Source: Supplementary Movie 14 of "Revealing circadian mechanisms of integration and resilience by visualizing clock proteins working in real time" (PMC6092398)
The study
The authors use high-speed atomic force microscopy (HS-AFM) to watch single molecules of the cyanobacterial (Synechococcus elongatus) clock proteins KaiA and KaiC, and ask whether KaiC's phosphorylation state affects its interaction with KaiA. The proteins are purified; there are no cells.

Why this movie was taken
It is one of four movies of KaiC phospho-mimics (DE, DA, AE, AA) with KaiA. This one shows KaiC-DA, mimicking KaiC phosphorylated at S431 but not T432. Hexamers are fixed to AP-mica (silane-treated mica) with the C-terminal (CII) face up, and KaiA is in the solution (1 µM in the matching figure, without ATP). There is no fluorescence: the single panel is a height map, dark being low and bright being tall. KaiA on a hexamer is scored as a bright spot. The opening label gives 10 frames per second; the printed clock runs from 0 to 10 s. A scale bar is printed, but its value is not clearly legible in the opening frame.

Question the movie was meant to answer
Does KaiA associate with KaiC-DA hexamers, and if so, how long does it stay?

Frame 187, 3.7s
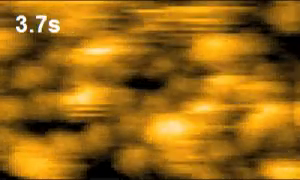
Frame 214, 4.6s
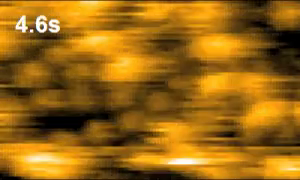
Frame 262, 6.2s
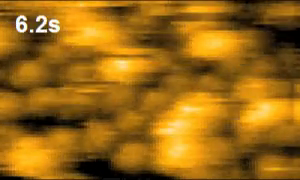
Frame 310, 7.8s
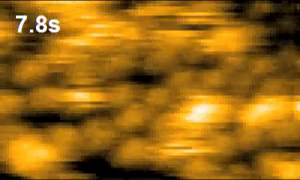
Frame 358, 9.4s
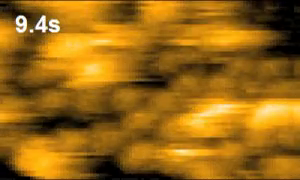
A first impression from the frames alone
The central gap closes when its bordering site becomes tall and reopens when that site drops. Seen: the gap is deep at 3.7-3.9 s, shallow at 4.3 s, largely filled while a tall peak sits beside it at 4.6-6.4 s, and reopens at 6.8-7.1 s as the peak goes. The lower-left gap persists, so this is not global drift or a contrast change. Inference: the tall object may be a hexamer that lifted or slid reversibly into the space, KaiA may have bridged the gap, or KaiA binding may have changed how the hexamer sits. This is also the longest stay with both start and end seen (about 2.5 s), so it should not be counted as simple KaiA binding until separated from hexamer movement.

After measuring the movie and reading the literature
Tall bound protein hides a neighbouring gap
In one event, a dark gap between clock-protein rings partly fills for about 2.9 seconds, most likely because a second protein landed on the ring beside it and its wide, probe-blurred outline covered the near side of the hole, not because the rings moved.

KaiA is a dimer that grips flexible tails on the CII face of KaiC. In this assay it appears as a tall bright spot on a carpet of hexamers. The first reader saw a dark gap close while a spot stood beside it and asked whether a hexamer had moved.

First, what cannot be tested: KaiA is unlabelled, heights are uncalibrated, and no matched KaiA-free or tail-less movie at 10 fps exists among those I opened. The cause below is inferred from one event.

The observation is real. After drift correction the rim site rises from about 95 to 160 grey units at 4.1 s and returns at 7.0 s. The gap goes from 13 to 57-73 and back to 12 while a second gap and the image median barely change. The correlation over 101 scans is 0.65; 0 of 92 circular shifts match it. The stay lasts about 2.9 s. Yet the gap is covered only partly, mostly on its near side, and it reopens at 6.1 and 6.6-6.8 s with the spot still present.

Hexamer motion is not favoured. The spot's centre never enters the gap, the site has hexamer height before and after, and four of four neighbours shift reversibly by at most 2.5 px, about 1 nm, close to controls. A spot of the same height given the widths of eight other spots predicts gap levels of 49-88; the empty level is 17 and the measured level 68. Gap level also follows the spot's vertical position when the measuring windows exclude the gap (rho 0.53-0.58). An ordinary KaiA footprint broadened by the probe can therefore explain the event.

Several results speak against a simple version. The prediction is broad, and half the widths fall short of 68. In the same movie the lower-left gap does not fill when the equally tall spot above it is on (26 vs 20 at one end, 10 vs 10 in the middle), while a third low patch rises mildly (52 to 71). So filling is clear at 1 of 3 pairs tested, and I lowered my probability to 0.75. KaiA leaning over the gap on its tail, as EM/SAXS models allow, could supply the rest, but the 2-3 nm shifts are near registration error.

One similar event occurs in the AE movie; DE is only suggestive, AA is untestable, and the controls are weak. In AE, hexamer-height objects also vanish for good, so layer loss is possible in this assay.

The stay lies within the published DA tails, and tip convolution is a recognised limit. The event is best treated as ordinary KaiA binding that hides a gap.

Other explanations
1. Hexamer slides or lifts reversibly into the gap (about 0.07). For: in AE, objects at gap (192,109) and (212,109) drop to about 0-10 and do not return, so layer loss may occur (objects not identified); neighbour (182,84) shifts reversibly 1.5-2 px, slightly above controls, and template matches at (163,61) and (182,84) are poorer during the event (0.73-0.91). Against: the peak centre stays at x about 116-126 and never enters the gap; its site has hexamer height before and after.
2. KaiA held off-centre over the gap on its tail (about 0.15; an added ingredient or a replacement for pure probe broadening). For: bump centre lies about 7 px (3 nm) toward the gap from a faint hexamer hump near x 115; the measured fill exceeds half the forward predictions; gap level follows spot position. Against: single event, shifts near the 1-3 px registration error, line dropouts.
3. KaiA binding changes how the hexamer sits (about 0.03): not required, not excluded.
4. Tip, drift or contrast change (about 0.03). For: (215,82) brightens at nearly the same scan (about 41) and registration falls from about 0.9 to 0.83. Against: control gap width 14.5/14.8/13.3 px and fine texture 8.9/9.2/9.0.
Ranges are judgement; 2 overlaps with the best explanation.

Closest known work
Nearest opened: PMC6092398 (source) - same tall transient objects on CII-up hexamers and their dwell times; does not mention gaps in the passages read. PMC10077026 (opened by passages) - HS-AFM review stating tip convolution makes width unreliable, most for molecules of tip-like size; same proposed cause, no Kai proteins. PMC3161067 (opened by passages) - SAXS/EM KaiA-KaiC with one KaiA dimer tethered about 35 A from the hexamer and multiple orientations; static averages, no surface. PMC7496922 (abstract only) - HS-AFM tip can disrupt binding; different question. Left as new: only that KaiA spots can hide adjacent gaps in these movies, a caution for image reading.

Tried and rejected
Global drift, contrast or tip change. Hexamer sliding. A strict height-to-depth coupling (not significant within the high state). A general rule that gaps fill beside tall spots: it failed at the lower-left gap. Spot bright-area correlation (0.54) dropped as partly circular, because the area window overlaps the gap; position was re-tested without overlap. Automated gap/neighbour search in DE, AE and WT takes the best of many pixels, gives no p value, and was dominated by zero-level background in WT. One run failed on blank frames and was repeated. Literature searches: checks.

